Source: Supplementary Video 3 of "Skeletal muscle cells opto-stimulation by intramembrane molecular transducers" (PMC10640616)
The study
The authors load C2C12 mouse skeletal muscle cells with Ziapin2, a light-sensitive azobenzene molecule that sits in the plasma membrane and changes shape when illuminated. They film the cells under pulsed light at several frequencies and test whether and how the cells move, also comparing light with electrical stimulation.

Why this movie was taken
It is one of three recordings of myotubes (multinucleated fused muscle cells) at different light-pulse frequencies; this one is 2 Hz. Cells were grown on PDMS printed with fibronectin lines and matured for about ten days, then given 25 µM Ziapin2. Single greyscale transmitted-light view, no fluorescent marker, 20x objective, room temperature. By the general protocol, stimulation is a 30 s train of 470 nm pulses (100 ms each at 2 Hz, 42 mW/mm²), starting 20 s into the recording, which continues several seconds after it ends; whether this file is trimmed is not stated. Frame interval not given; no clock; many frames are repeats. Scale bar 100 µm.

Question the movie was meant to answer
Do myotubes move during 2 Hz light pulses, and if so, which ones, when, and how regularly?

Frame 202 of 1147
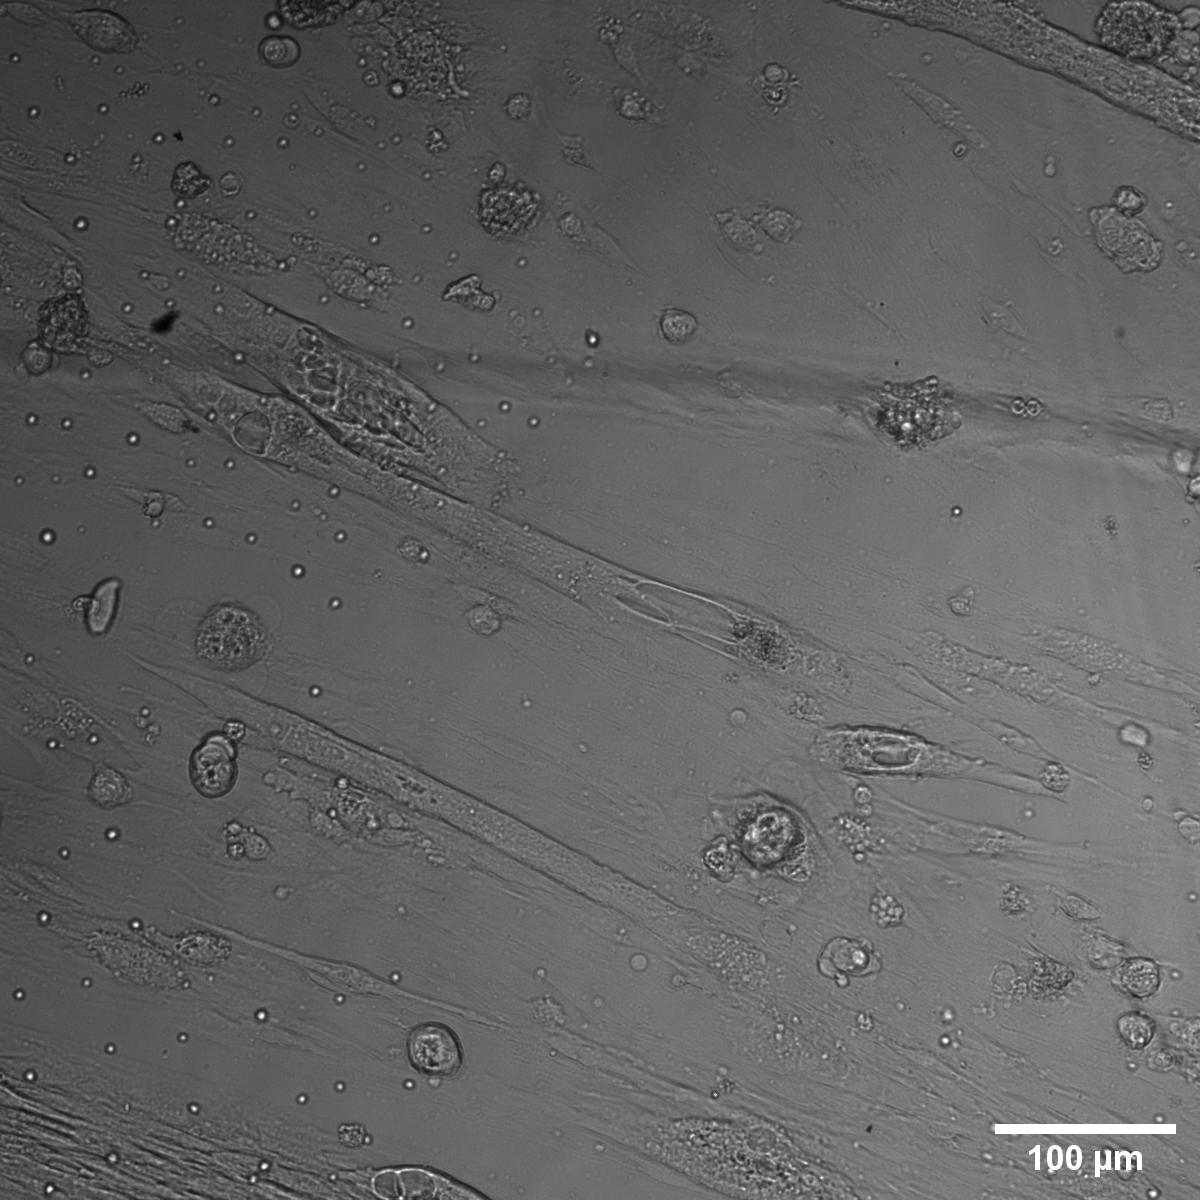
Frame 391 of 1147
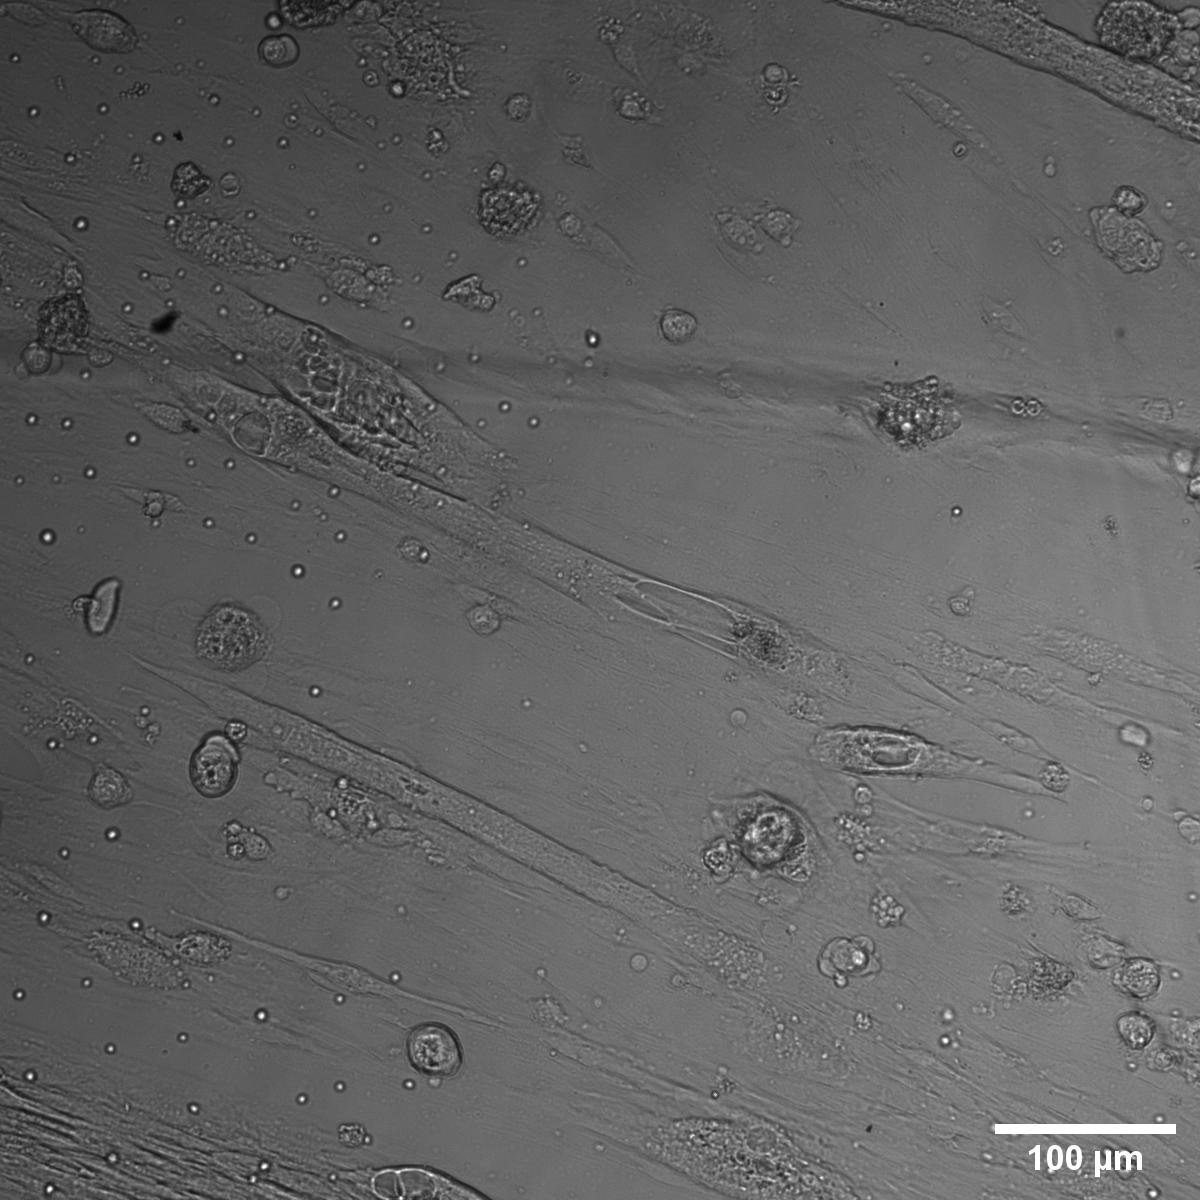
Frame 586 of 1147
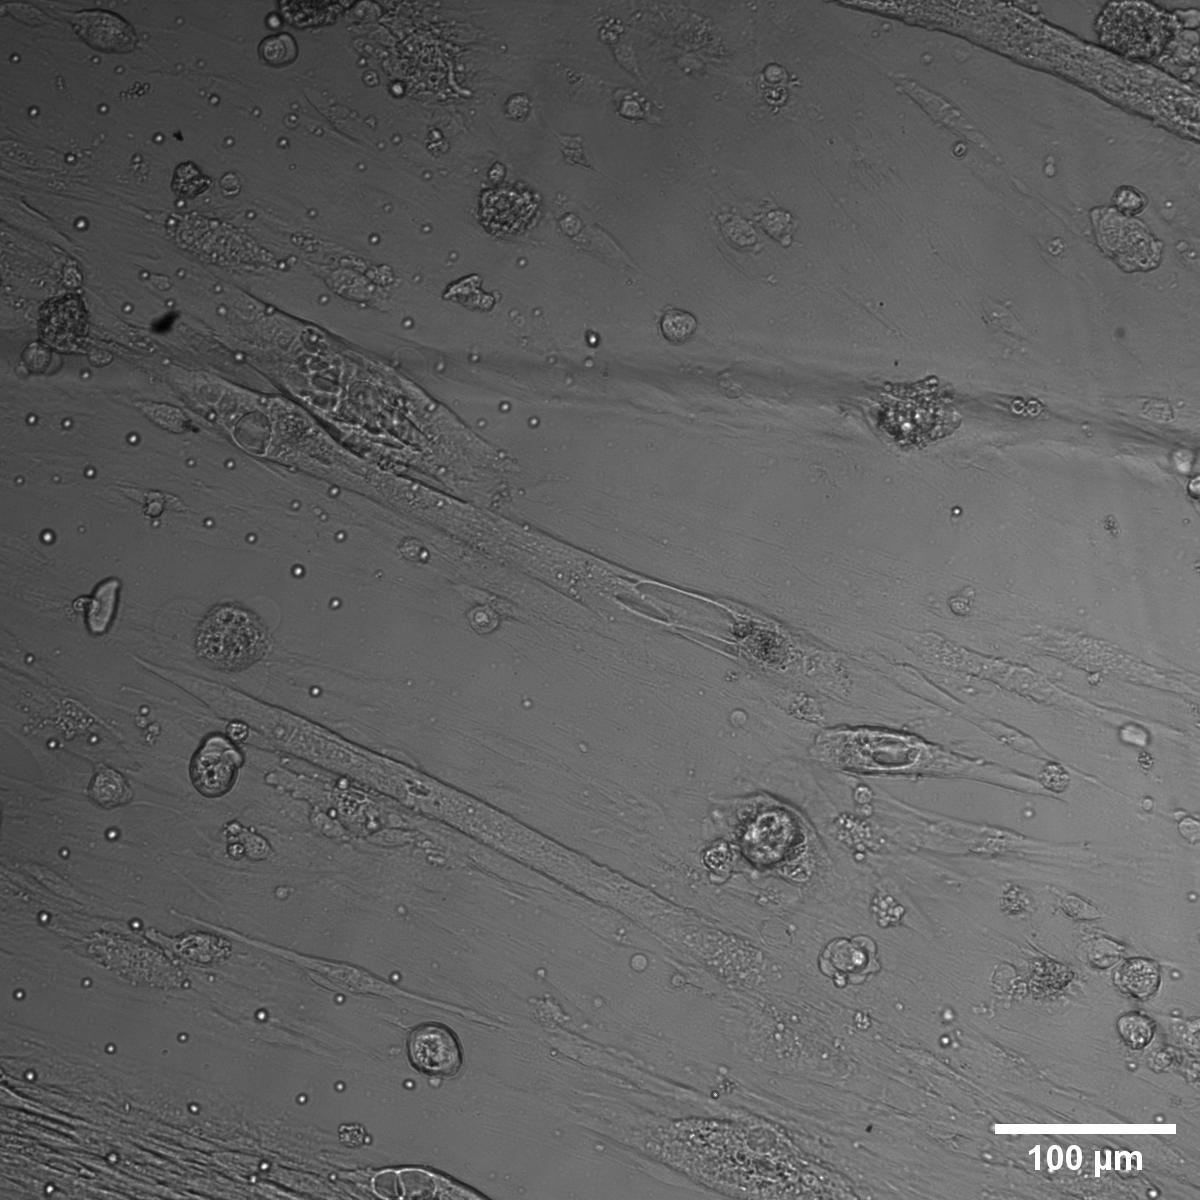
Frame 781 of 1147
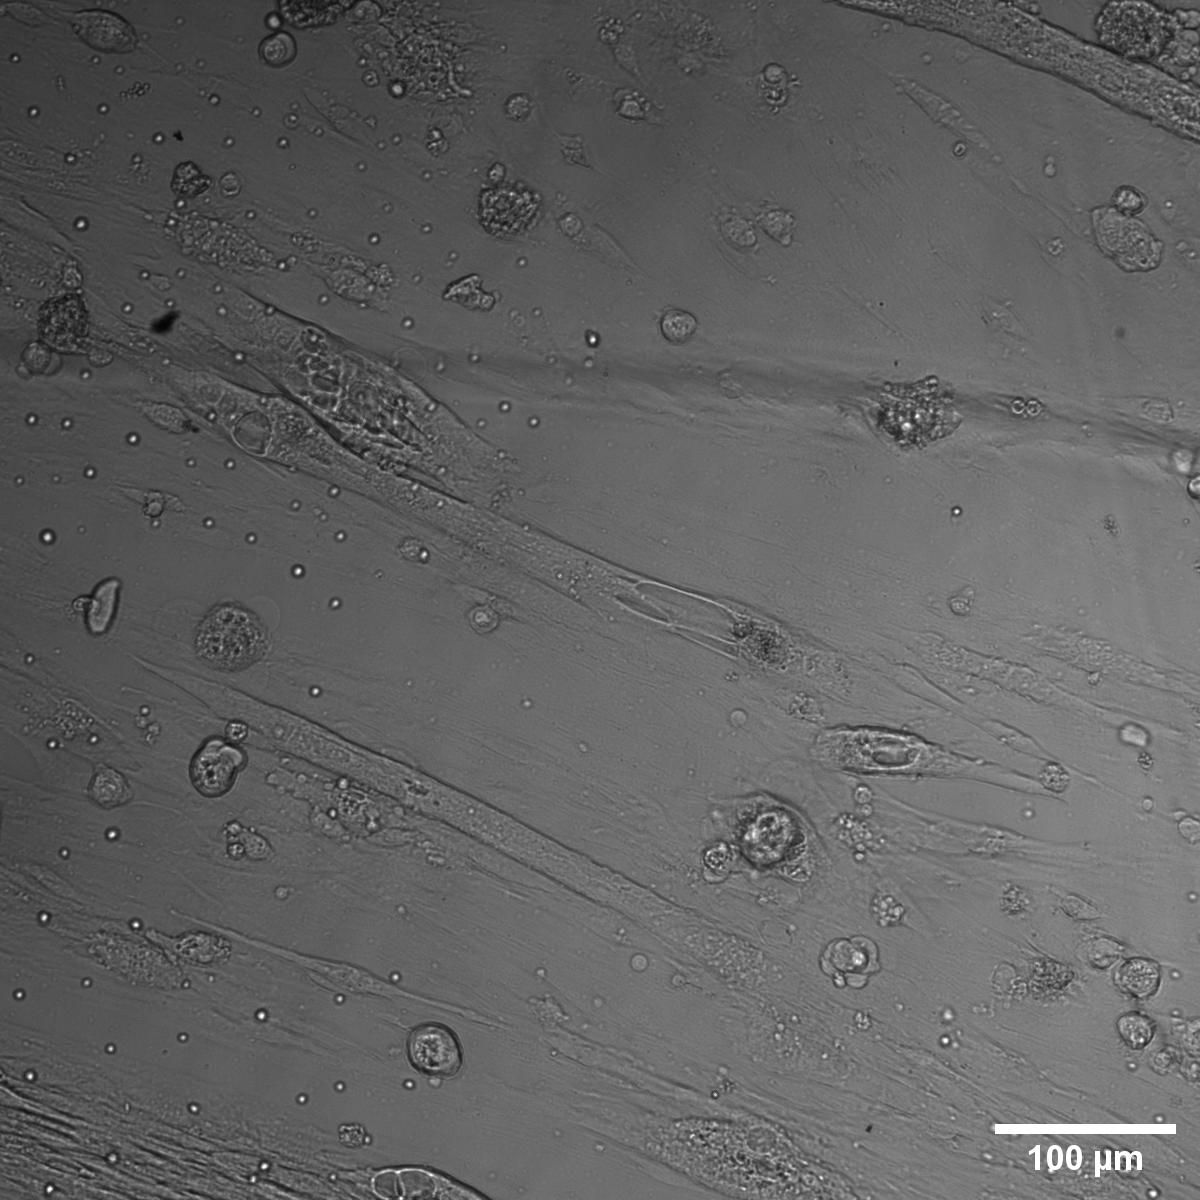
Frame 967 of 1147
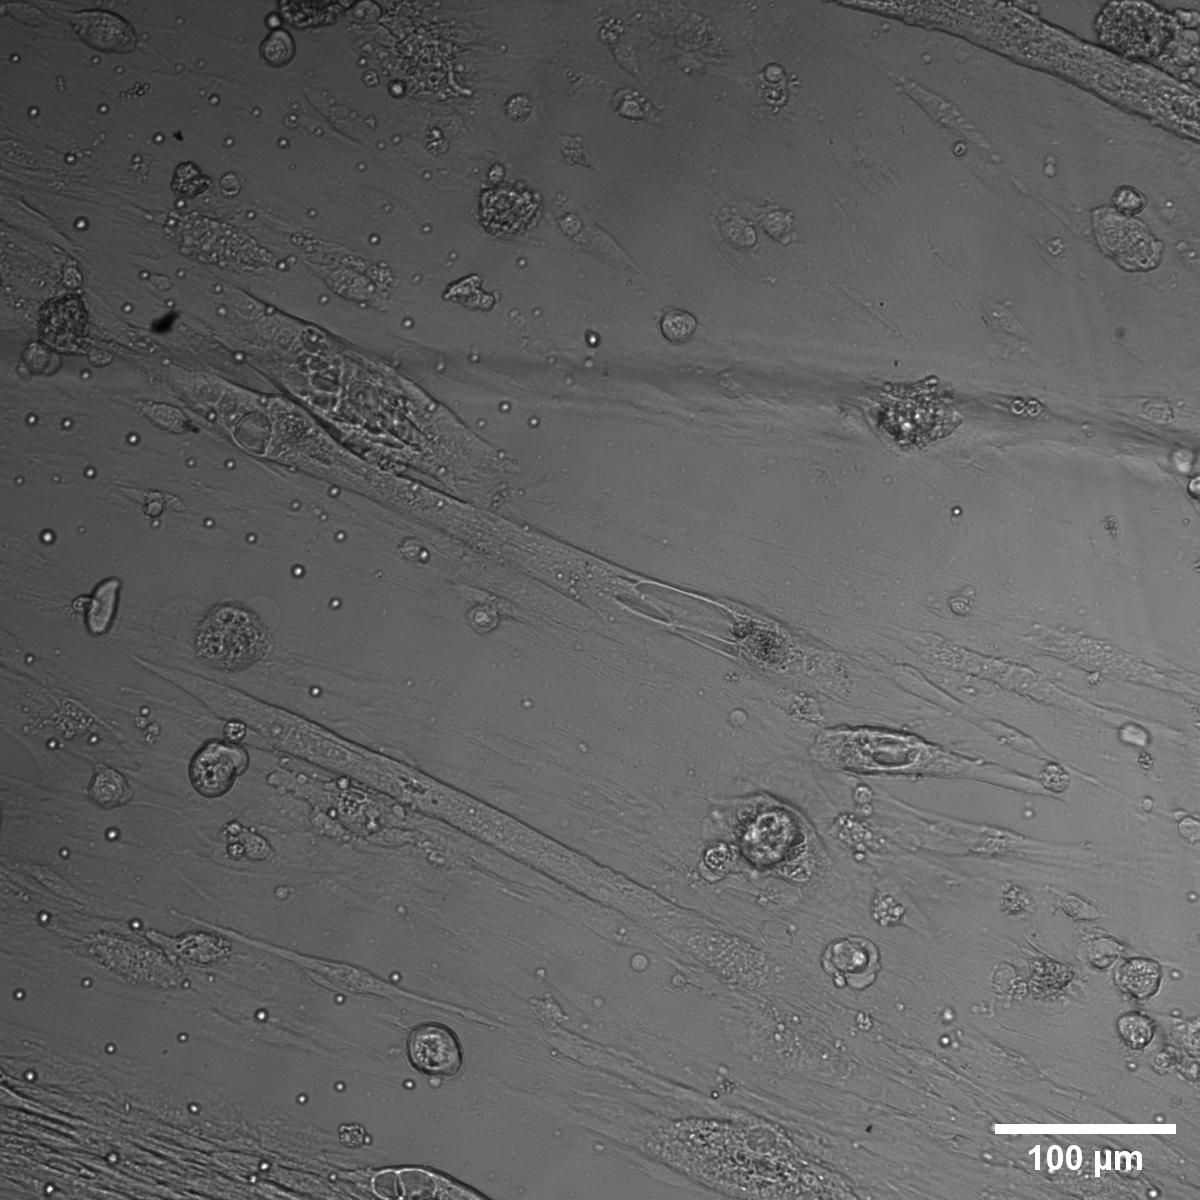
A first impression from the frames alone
Strict every-second-pulse response, locked to odd pulses for all 60 pulses. The frame-by-frame notes record 30 twitches for 60 pulses, always on the same alternate pulses, with no visible tug on the upper myotube when a pulse is skipped. The sampled panels are too sparse to show this alone. The cell is near peak contraction when the skipped pulse arrives, which favours refractoriness over random failure or weak drive. Whether the refractory step lies in the membrane, in calcium release or in Ziapin2 itself is a guess. The lower myotube follows 1:1 under the same light, which argues against a missing or weak pulse. An all-or-none dropout in cultured skeletal muscle driven by a membrane photoswitch would be a useful clue to whether light triggers a regenerative event or only a graded one.

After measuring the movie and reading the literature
Muscle cell answers exactly every second light pulse
Under light flashing twice a second, one unit of cultured muscle (a cell and the muscle fibre beside it) twitched on all 30 odd flashes and showed no detectable twitch on all 30 even flashes, while another fibre in the same picture twitched on every flash.

Two tests the explanation needs could not be run: the same cell at another pulse rate, and voltage or calcium in the skipping cell. What follows is a firm pattern in one unit and an inferred cause.

A vacuolated muscle cell and the upper myotube beside it answered 30 of 30 odd light pulses and 0 of 30 even ones. They are one of two moving units in the only 2 Hz movie. Light leaking into the picture dates all 60 pulses, equally bright on odd and even turns. The cell moves about 3 um on odd pulses and relaxes through even ones. In a wider window no even pulse gave a rise above a quarter of a twitch. The largest were 0.15 um on pulse 28 (6%) and 0.07 um in a weakly moving patch (11%), so a response below about 10-15% stays possible. The lower myotube twitches equally on odd and even pulses, so a full even twitch would have been seen. The unit is still before light; afterwards one patch drifts up to 0.21 um, under 8% of a twitch.

The first reader was right about the pattern. The upper myotube, however, is not a still neighbour: it moves in the same two-to-one rhythm, and towing cannot be separated from shared excitation.

Random failure and missing light are excluded. A built-in 1 Hz rhythm is unlikely but not refuted. The best account is two-to-one block by slow recovery, between 0.5 and about 1 s. Longer twitches (0.31-0.37 against about 0.25 s, the latter biased low) and a one-sample later start on the first pulse fit it weakly. The cell is at peak when the skipped pulse begins but half relaxed when a response would be due, so peak contraction is not shown to be the cause. Membrane, calcium release and Ziapin2 remain open.

At 1 and 0.5 Hz all tracked patches follow every pulse, 30/30 and 15/15, without alternation. These are other cells, so this agrees with the account but does not test it.

The paper reports failures at 2 Hz, blamed on immaturity or temperature, and has no alternating class. Its Fig. 3c shows a bar near 1.1 Hz that the text does not discuss. Whether those myotubes alternate is untested. The nearest opened papers on Ziapin2 in heart cells report occasional misses, not strict alternation, in the passages read. Two-to-one block is familiar in excitable tissue, so this is a clean single instance of a known kind; counting odd and even pulses in the deposited traces would show how common it is.

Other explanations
1. Random failure at p = 0.5: excluded; 30/30 and 0/30 (chance about 2^-59). <1%.
2. Missing or weak even pulses, or dropped frames: excluded; 60 onsets, equal light step, other myotube follows. <1%.
3. Weak or subthreshold even drive through slow recovery of the drive itself (Ziapin2 return, recharging, uneven loading): same pattern predicted; a field-wide limit is disfavoured by the 1:1 myotube, a cell-specific one is not. This is the part of the 70% whose site is open, and blends into it; separately about 17%.
4. Intrinsic 1 Hz rhythm switched on and reset by light: the unit is silent before and after light and starts with pulse 1, but it was not filmed at another rate. About 6%.
5. Mechanical masking (a shortened cell cannot shorten more): it relaxes through the even window with no matching rise. About 4%.
6. A small graded even response below the detection limit: not excluded; about 2% as a cause of the apparent skipping.
7. Passive towing between vacuolated cell and upper myotube: not separable; changes which cell is blocked, not the pattern.

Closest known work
Nearest: PMC10640616 (opened), the source: same cells and light, reduced following at 2 Hz and an undiscussed ~1.1 Hz bar. New here: the strict odd/even locking in one unit, with a 1:1 unit beside it.
PMC9984557 (passages read): Ziapin2 in hiPSC cardiomyocytes at 24 C, 'just few failures' at 0.5 Hz. Same photoswitch and missed pulses; heart cells, no strict 2:1 in the passages read.
PMC11600573 (passages read): Ziapin2 in adult mouse ventricular myocytes, threshold action potentials, 0.82 Hz contraction under 1 Hz light; no alternation in the passages read.
PMC4650824 (passages read): channelrhodopsin C2C12 myotubes with depolarized resting potential (-21 to -39 mV untrained); no skipped-pulse passage found.
PMC10427763 (passages read): optogenetic primary myotubes at 2-10 Hz; none found.
PMC13247415 (opened, word search empty).
That refractoriness gives 2:1 capture is textbook knowledge, not looked up. Nine searches found no paper on strict alternate-pulse capture in cultured myotubes; title and abstract search could miss one.

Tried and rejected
Gradient-regression motion gave sign flips and baseline shifts; replaced by patch tracking. Upper-tip patch discarded for tracking jumps. Template fit of the lower myotube gave 1.28 +- 0.13 and 1.07 +- 0.07: the first is a poor fit because twitches start from incomplete relaxation, but both recover a full even twitch. Folded half-rise lags in a check exaggerate the delay between units for the same reason and are not used. The earlier even-window increment in a check covered 29 pulses and only lags 2-4; a check repeats it on all 30 with a longer window. My earlier statement of silence rested partly on a short tracked stretch; a check tracks the full movie. The 0.5 Hz response count in a check (15/15, 14/15, 15/15, two patches at threshold) used frame differences; tracking gives 15/15 in all three. In the 0.5 Hz movie one patch moved 0.78 px after light, against 5.14 px per twitch, not explained. Checks failed and were redone.

